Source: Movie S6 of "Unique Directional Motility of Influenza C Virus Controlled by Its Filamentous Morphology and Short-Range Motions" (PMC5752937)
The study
The authors place purified, unlabelled influenza C virus particles on glass coated with bovine mucin, which carries the viral receptor, and track single particles. They compare a mostly filamentous strain (Ann Arbor/1/50, AA) with a mostly spherical one (Taylor/1233/47). There are no cells.

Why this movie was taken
A fraction of AA particles are spherical (diameter below 0.3 µm was the criterion), and these are filmed here to examine the role of particle shape. One greyscale panel, surface reflection interference contrast microscopy, 100× objective, in PBS at 25 to 27 °C. There is no fluorescent marker: particles at the glass appear dark on a grainy grey background. The methods give one image per second; the movie is said to play at 100× speed. No clock is printed, and the exact time between file frames is not confirmed. Scale bar (black, lower right) 1 µm.

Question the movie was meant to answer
What, if anything, do individual spherical AA particles do on the mucin surface over time, and what paths, if any, do they trace?

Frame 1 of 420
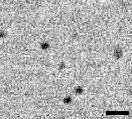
Single influenza C virions are sitting on a lawn of their own receptor, with no cell present to move them. From other work, one spike protein, HEF, does nearly all the surface business: each trimer binds 9-O-acetylated sialic acids, which bovine mucin carries in abundance, and its esterase site removes the 9-O-acetyl group, destroying the receptor. A virion is held by many weak, short-lived HEF-sugar bonds, so it can stay attached while individual bonds turn over. If the esterase strips receptors beneath it, new bonds should form more readily on uncleaved mucin, which could bias its movement. In an airway, that could help a virus get through mucus. The experiment asks whether this needs a filament's elongated shape or whether spheres of the same strain can also move, and along what paths.

At the start, several separate virions lie at the mucin surface, three of them compact and strongly dark, without the elongated outline of filaments; their apparent width is broadened by optical blur. The dark interference contrast fits close apposition to the glass. Two fainter particles are probably smaller, held farther from the surface or only loosely attached. One frame cannot show whether any virion is moving, or whether the mucin has already been cleaved.

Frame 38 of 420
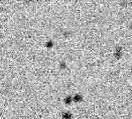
Some spherical virions are now creeping across the mucin while others hold their place, so a filament's shape is not required for displacement. The right-hand member of the lower pair advances about 0.3 µm toward its almost stationary partner, in small steps that mostly add up in one direction. The strongly dark virion above shifts about 0.2 µm along a different heading, and another enters from the lower edge and edges toward the pair. These differing directions, next to a stationary neighbour, argue against stage drift or flow.

The moving virions stay dark and close to the glass, which suggests they remain attached while moving. HEF bonds probably break and re-form beneath them, with receptor cleavage possibly favouring forward binding, but a biased path this short could still be chance. The faint central virion darkens and then fades with little net displacement, perhaps because its distance from the surface fluctuates on a looser attachment.

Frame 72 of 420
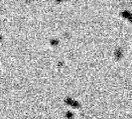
The moving spherical virion of the lower pair changes course: it closes in on its nearly stationary partner, then swings past its flank, so the line joining them turns clockwise. The two stay distinguishable, and blur alone could make them seem to touch. The virion may be steering onto uncleaved mucin, since receptors beneath the partner have probably been depleted by its HEF esterase. Steric blocking, or sticking and pivoting as a pair, would fit equally well.

The upper dark virion keeps creeping, by roughly half its apparent width, on much the same heading as before. That persistence makes undirected wandering less likely, though it does not exclude it. The lowest virion makes only a small shift, and the weakly dark one on the right holds its place.

Near the upper right edge, a large, elongated dark object appears abruptly late in the interval, too suddenly for this creeping. It probably landed from solution, as a short filament or a cluster.

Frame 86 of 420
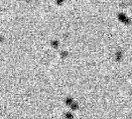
The faint central virion now breaks away from its site and moves toward the upper dark virion. Within the first couple of frames it shifts by about 0.3 µm and darkens, then creeps more slowly and fades again. A loosely held sphere could do this if most of its HEF bonds let go together and it re-bound on nearby receptor-bearing mucin. A different virion landing there remains possible.

The moving member of the lower pair keeps swinging around its still partner, which again fits either steering or pivoting. The elongated object at the upper right edge, present at full darkness from its first frame, now creeps about 0.2 µm further into view with both unequal lobes moving together, as expected of two joined spheres or a short filament. It therefore probably landed first and crawls on its new HEF bonds, although a jump from just outside the field is possible. Another sphere edges in across the top of the field. The upper dark virion has nearly paused. Its small shift resembles those of several other virions, so slight drift could explain it, but not the central virion's opposite course.

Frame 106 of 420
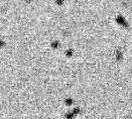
The moving virion of the lower pair lets go of its partner's flank and continues past it, opening a clear gap while the partner stays put, so a rigid joined pair pivoting in place no longer fits. It ends up beside the lowest virion, their dark outlines touching. A transient stick or steric blocking remains possible for the earlier swing, but leaving the partner also fits HEF releasing spent receptors and binding uncleaved mucin ahead.

The central virion darkens early, suggesting closer apposition to the glass, then creeps steadily by a little over half its apparent width. Its path bends: instead of continuing toward the upper dark virion, it passes to one side and moves away. Avoidance of a receptor-depleted patch is one guess; a chance turn is another.

The elongated object and the virion at the left edge also creep steadily, while several others hold still, which argues against drift. The object advances only about 0.15 µm over this interval, so having gained its hold at once it now travels at the slow pace of an attached particle.

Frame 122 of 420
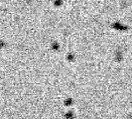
The moving virion of the lower pair probably detaches from the mucin. It stays pressed against the lowest virion for most of the interval, making almost no headway, then vanishes within the last few frames while both neighbours hold their places. If its HEF had cleaved most receptors within reach, too few bonds might remain to hold a small sphere. A quick shift onto the lowest virion, or past it out of view, cannot be excluded.

The central virion turns again. It nearly pauses and fades, then darkens as it moves about 0.2 µm on a heading roughly at right angles to its previous one, toward the lower group. Two sharp bends within a few tens of frames make its path winding, as expected if each short run is set by the few HEF bonds then in reach; chance turns would look the same.

The elongated object creeps and turns, its leading lobe shifting farther than the rear one, which fades and then darkens again. Unequal grip along its length could cause this, as its HEF bonds release and re-form at different rates at each end.

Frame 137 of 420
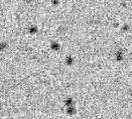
Virions exchange between solution and the mucin here, as well as crawling along it. One appears abruptly in open mucin beyond the still mid-field virion, faint at first and then darker, with no track leading in, so it probably landed and gained HEF bonds.

The lowest virion fades almost to nothing early on. A dark particle later appears closer to the stationary partner, touching its flank. The same sphere may have lost its grip and re-bound nearby, but a new arrival, or the virion that vanished earlier, is equally possible; that earlier loss therefore need not have been permanent.

The elongated object's lobes fade and a gap opens between them, with little change in spacing. It may be a short filament rising from the mucin at its middle, or two loosely joined spheres, as its HEF contacts loosen.

The central virion creeps another half-width along its latest heading while its neighbour stays put. The weak right-hand virion neither travels nor changes contrast appreciably, so the fading of the others is not a general loss of focus.

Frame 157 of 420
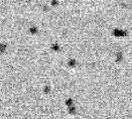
The elongated object regains its grip, so its fading was reversible. Both lobes darken strongly within a few frames and the gap between them closes, as expected if a short filament or joined pair is drawn back to the mucin by new HEF bonds. It then holds roughly in place before a late sideways shift, while its rear end fades and recovers more than its leading end.

The virion that had landed beyond the still mid-field one behaves differently: after darkening within its first few frames it stays dark and does not move measurably. A newly bound sphere can therefore settle firmly without starting to crawl, perhaps because its HEF has not yet cleaved enough receptors beneath it, though that is a guess.

Binding from solution probably continues. A dark sphere appears abruptly, without a track, between that virion and the lower pair, creeps slightly, then weakens. A fainter particle appears near the top-edge virion. The lower pair stays in contact, with the lower sphere swinging slightly around its steady partner.

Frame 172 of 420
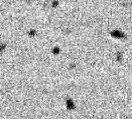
Neighbouring virions on the same mucin are moving toward opposite states of grip. The sphere off to the side above the lower pair fades gradually and is almost gone by mid-interval. The next sphere up, toward mid-field, creeps about half its apparent width and then dims to a faint trace. Meanwhile the dark mid-field virion above it tightens its contact, darkening as it covers a similar distance, mostly in the second half. A focus change should not affect close neighbours so differently. The slow fading suggests HEF bonds being lost a few at a time, probably as the esterase depletes receptors, though either sphere could still re-bind.

The upper virion also creeps about half a width on a similar heading, but the right-hand weak virion and the left-edge one barely move, so drift alone does not explain it.

The lower sphere draws in against its steady partner until the two outlines merge, more likely closer packing than fusion. The elongated object advances and tilts, its leading end staying darker than its rear.

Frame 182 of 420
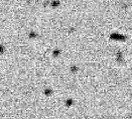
The lower pair breaks up: its two spheres stay packed together for most of the interval, then one compact virion remains near the steady partner's site. The lower sphere probably lost its last HEF bonds or lifted out of contrast, and no track shows where it went. Separation back to a single sphere favours close packing over fusion.

At the same time a faint particle darkens off to the side, about 1.1 µm away. It sits within about 0.1 µm of the spot where another sphere had faded, and a trace persisted there meanwhile, so this is most likely that sphere being drawn back to the mucin by new HEF bonds, not the lost partner re-binding. Near-disappearance is thus again reversible.

The sphere below mid-field, which had dimmed to a trace, also darkens as it creeps. The mid-field and upper virions shift slightly on a similar heading, as does the elongated object, which also turns. The top-edge and weak right-hand virions hold, arguing against stage drift, though slight flow nudging loosely held particles could contribute.

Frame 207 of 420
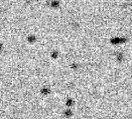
Another virion gains a hold beside the steady sphere at the lower site. It darkens within about three frames against that sphere's far flank with no track leading in, then creeps away by nearly half its apparent width, opening a gap while the steady sphere stays fixed. This could be a landing from solution, or the former lower partner re-binding close to where it let go only a few frames before. The sphere off to the side above it weakens and darkens again with little displacement, so its contact fluctuates without release.

The sphere below mid-field swings sideways, darkens, then swings back with little net progress, as expected of a particle wandering on a few short-lived bonds.

The upper virion advances about half a width, while the elongated object pivots as its darker end moves farther than the other, probably because the two ends hold the mucin unequally. The left-edge virion moves the opposite way and the top-edge one holds, so drift alone cannot explain these paths.

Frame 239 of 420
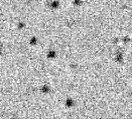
A newly bound virion crawls across the mucin soon after arrival. It appears beside the upper virion with no track leading in, probably landing from solution, then covers about one and a half apparent widths along a gently curving path that mostly leads away from its neighbour. The upper virion makes only a small shift the other way, so drift cannot explain this. HEF binding and cleavage biased toward intact receptors would fit, though the path is too short to exclude chance.

Binding is balanced by release: the sphere beside the steady lower virion stays dark and nearly still, then fades to a trace and vanishes within a few frames, probably losing its last HEF bonds. Another sphere appears near the top-edge virion and creeps toward the field's edge.

The elongated object tilts while dark, then both ends fade together and a gap reopens between them. This recurrence suggests a linked particle repeatedly lifting from the mucin, although a loosely joined pair remains possible. The nearby weak right-hand virion keeps its contrast meanwhile, which argues against a focus change.

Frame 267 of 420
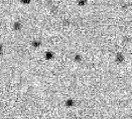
Several virions now loosen or lose contact abruptly, while others still arrive. The top-edge virion stays dark and nearly still, then within a frame or two becomes a faint smear that lingers beside its old place, so it has probably lifted on a few remaining bonds and not left. The sphere off to the side above the steady lower virion, dark shortly before, falls to a trace late while the steady virion holds. Darkness reports closeness to the glass, so it does not count HEF bonds: a close-held sphere may hang on few, and lose them almost together. Against these losses, a new dark sphere appears at the top edge and stays.

The faint central particle disappears just as a darker sphere appears about 0.6 µm away, with no track between. It probably let go and re-bound in one step; influenza A virions show similar rapid glides between spells of crawling (PMC5366856). A fresh landing is possible.

In the diagonal row of three spheres, the middle one creeps toward the inner one while the outer one creeps away, so drift cannot explain both. The elongated object loses one lobe's signal first, then most of the other's. That weakens the linked-filament reading, though one end could lift before the other.

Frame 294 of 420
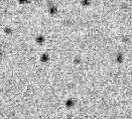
Crawling and exchange with solution carry on together, and the diagonal row breaks up as its spheres take different courses. The outer virion stays faint but moves about one apparent width farther out. The middle one nearly fades, then darkens while shifting almost 0.3 µm away from its former heading, abandoning its approach to the inner virion, which itself moves off in another direction. Each probably follows its own local supply of intact receptors, but chance turns would look similar. The steady lower virion holds throughout, so drift cannot explain these paths.

The faint smear left by the top-edge virion persists briefly, then darkens to a full sphere over a few frames at the same spot and stays. This is most likely the same virion, its contact loosened and then restored, though a new landing is possible. Another sphere appears below the steady virion, barely moves, then fades to a trace, a brief stay that suggests too few lasting HEF bonds. The right-hand virion is unchanged, while its mid-field neighbour wobbles and weakens. The elongated object has not recovered; only one lobe's faint trace remains.

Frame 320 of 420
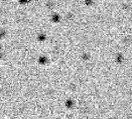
Spherical virions now move in two modes: slow creep with contact kept, and sudden steps in which grip is lost and regained. The dark sphere just below the top edge fades to a trace, then a dark sphere appears almost one apparent width away, toward mid-field, and stays there. The faint mid-field virion wobbles in place, then jumps by just over one width and briefly darkens before weakening. In both, most HEF bonds probably let go together and the virion re-bound on nearby mucin, although unseen replacement by another particle is possible.

The faint outer virion creeps, mainly in the second half, another width outward to the field's edge, continuing its earlier heading. That persistence fits binding biased toward uncleaved receptors but does not prove it. The two dark spheres inward of it creep apart, the lower more steadily. The steady lower virion and right-hand virion hold, so neither drift nor flow explains these differing paths.

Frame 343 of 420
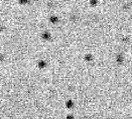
Slow creep with contact kept now dominates, and two neighbouring spheres continue to part. The lower advances about half its apparent width, steadily after a brief pause. The other covers slightly more on a sharply diverging heading, then slows as it nears the virion that recently stepped inward from the top edge. The steady lower virion and the right-hand one stay in place, so drift cannot explain this. Such sustained headings would fit HEF cleaving receptors behind and binding intact ones ahead. Approach to a neighbour, however, gives no sign of avoidance.

The top-edge sphere nearest the right-hand virion creeps sideways by over half a width, mostly early, then nearly stops and darkens. The mid-field virion fades and darkens more than once near its original position, then makes a small late shift and darkens, so its loosened grip was reversible.

Below the steady virion, a faint particle lingers and darkens abruptly at the end, probably as HEF bonds draw it closer, although a fresh landing is possible.

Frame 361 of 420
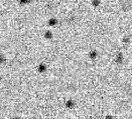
Grip and travel come apart again here: a virion can nearly lose its contact, regain it, and then move. The mid-field virion fades almost to a trace, darkens close to where it faded, then steps toward the right-hand virion, ending about 0.7 of its apparent width from its start. Most HEF bonds probably loosened, then re-formed on nearby receptors.

The lower of the two parting spheres keeps its heading for another half-width, staying dark. The other creeps on more slowly, while the virion that stepped inward from the top edge now moves toward it, mainly late, so their gap narrows by about a quarter. This mutual approach again gives no sign of avoidance and could be chance.

The particle below the steady virion fades within a few frames and is lost, so its sudden darkening was no lasting hold. Two others appear at the lower edge without tracks; one soon slips out of view. They probably landed, but may have come from outside the field. The steady virion holds, arguing against drift.

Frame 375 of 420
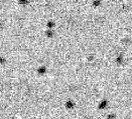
An elongated virus particle lands on open mucin beside the steady lower virion and swivels while holding on. It appears already dark within two frames, with no track leading in, so it was probably captured from solution by many HEF bonds at once. It is a short filament or a touching pair of spheres. Its long axis then turns clockwise as it creeps about a third of a sphere's apparent width toward the steady virion, probably because HEF bonds exchange unequally at its two ends.

The mid-field virion does the opposite: it fades to a trace while backing away from the right-hand virion, undoing much of its recent step. That step was therefore not the start of a sustained path.

The two approaching spheres keep closing, their gap shrinking by about a third until their blurred outlines nearly meet. This weakens any idea that each avoids mucin its neighbour has depleted. The lower parting sphere still holds its heading, while the steady virion barely moves, so drift is unlikely.

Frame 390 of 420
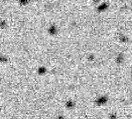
The two approaching spheres meet, and one is then apparently lost. Their gap closes to a single elongated outline, which shortens over the next frames until one compact virion remains, between the sites they had held. One sphere probably lost its last HEF bonds, perhaps because both esterases had depleted the receptors beneath them or because crowding limited new bonds. A virion riding over its neighbour and out of contrast is possible. Either way, approach to contact counts against avoidance.

Another elongated particle lands abruptly beside the top-edge sphere at the upper right, already dark. It stays bound and turns a little, while that sphere fades almost to nothing, through release or a slip toward the field's edge.

The elongated particle beside the steady virion keeps rotating clockwise, but now creeps about half a sphere's width toward mid-field, so its drift toward the steady virion did not last. The lower parting sphere pauses, ending its long directed run for now, and with the steady virion's stillness argues against drift.

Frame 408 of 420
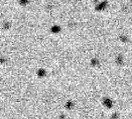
The elongated particle beside the steady virion reverses its swivel, so its earlier clockwise turn was not a fixed sense of rotation. While hardly advancing, it swings counterclockwise until its axis is steep. Late on it fades almost completely for about two frames, then is back at full darkness about half a sphere's width farther from the steady virion and tilted the other way. The swivel probably comes from the two ends releasing and re-forming HEF bonds by turns, but the final step looks like nearly the whole particle letting go and re-binding; replacement by another particle is possible.

The mid-field virion likewise stays faint and nearly still, then steps over half its width and darkens, as if re-bound on nearby receptors. The steady virion does not share either step, so drift is unlikely.

The sphere left after the merger creeps under half a width and, near the end, darkens abruptly by about 40%. Closer contact would explain this; a partner hidden against it cannot be ruled out, since no separate sphere reappears. The lower parting sphere resumes a slow creep, so its pause was temporary. The upper left-edge virion edges inward but fades, moving while its contact loosens.

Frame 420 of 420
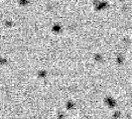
Darkness and travel separate once more as the movie ends. The mid-field virion fades to a trace within a few frames, creeps on while faint, then partly darkens again about 0.7 of its apparent width from its start. Most of its HEF bonds probably released and some re-formed nearby, so its recent darkening was not lasting hold. The lower parting sphere instead fades steadily with little travel, and the faint particle near the right-hand edge nearly disappears, while the right-hand and steady virions keep their contrast. Such selective fading argues against defocus.

The elongated particle regains a longer outline but briefly steepens and tilts back, with no net swivel. Its small shift is only modestly larger than the steady virion's, so slight drift may contribute. The upper left-edge virion creeps about a third of a width farther inward.

Over the movie, spheres crept along short, often bent paths, stepped, bound and released. Elongation is therefore not required for movement, but without an HEF inhibitor the esterase's role remains inferred.

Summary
The system is a set of influenza C virions held on mucin by many short-lived bonds between the spike HEF and sialic acid. From other work, HEF also removes the 9-O-acetyl group that makes this sugar a receptor (PMC4707155), which could bias re-binding toward intact mucin. Times are frame numbers, as the interval is unconfirmed.

By frame 38 some compact virions crept while others held. The upper dark virion had shifted roughly 0.4 µm by frame 122 and could be followed to the end, about 1 µm from its start after a path of about 2 µm. The central virion jumped from its site at frames 72-74 and turned sharply by frame 106 and again by frame 122. An elongated particle appeared at full darkness in a single frame (72). From about frame 122, virions vanished or appeared without tracks, which is probably release and landing, but several that nearly vanished darkened again in place. Sudden steps punctuated the creep (frames 72-74, 262-263, 302-304, 405-408). Two spheres converged over frames 343-390, leaving one outline. New elongated particles landed by frames 375 and 390, one of which pivoted.

The steady lower and weak right-hand virions shifted together by about 0.25 µm, which is slow stage drift; with it removed, neither moves measurably.

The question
The movie answers this largely. Compact AA particles move while staying near the mucin, so an elongated shape is not required. Frames 1-38, 86-122 and 343-361 show this best, with neighbours taking different headings or staying still. Their paths are winding: runs that keep a heading for tens of frames, then bends, pauses and occasional steps. Some particles do not move, and others bind or leave.

With drift removed, three of six long tracks, including the upper dark virion, keep their heading more than simulated random walks do (displacement exponents about 1.7, against 1 for a random walk and 0.3 for the immobile particles). Two others cannot be told from chance, and one is borderline. Short persistence is therefore real for some spheres, but sustained directed travel is not shown. For influenza A on fetuin, crawling with rapid glides and overall random-walk spreading is reported (PMC5366856).

This movie has no HEF inhibitor. In the companion movie with anti-esterase antibody, particle rearrangement drops sharply soon after addition, which supports a role for the esterase, though antibody could also act by blocking or cross-linking HEF. Blur prevents confirming a diameter below 0.3 µm, and elongated particles are present, so they should be excluded from tracking.

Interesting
1. The lower virion stays fixed throughout while neighbours creep or leave. It may have little esterase activity, or be stuck to bare glass. The stillness is near certain, the cause unknown. Adding esterase or free receptor would test this: a HEF-bound virion should release, a glass-stuck one should remain.

2. Fading is often not release. One sphere fell to a trace and returned at the same spot (frames 164-182), another became a smear and recovered (frames 260-275), while others vanished soon after being dark. Close contact may therefore be a poor measure of bond number. For influenza A, particles are thought to stay bound until receptors are widely cleared (PMC6107293). I am fairly sure of the pattern, but track breaks limit it. Fluorescently labelled virions imaged by TIRF, on mucins of different receptor density and with an esterase inhibitor, would separate release from lifting.

3. Two spheres approach until their outlines meet, and the total contrast then falls from that of two to about that of one over some 15 frames (frames 361-396), before partly rising again. Cleaved mucin may not repel neighbours, or depletion between them may cause release; one sphere hidden against the other is possible. One encounter could be chance. Many tracked encounters, compared with simulated random paths and with inhibited virus, would decide.

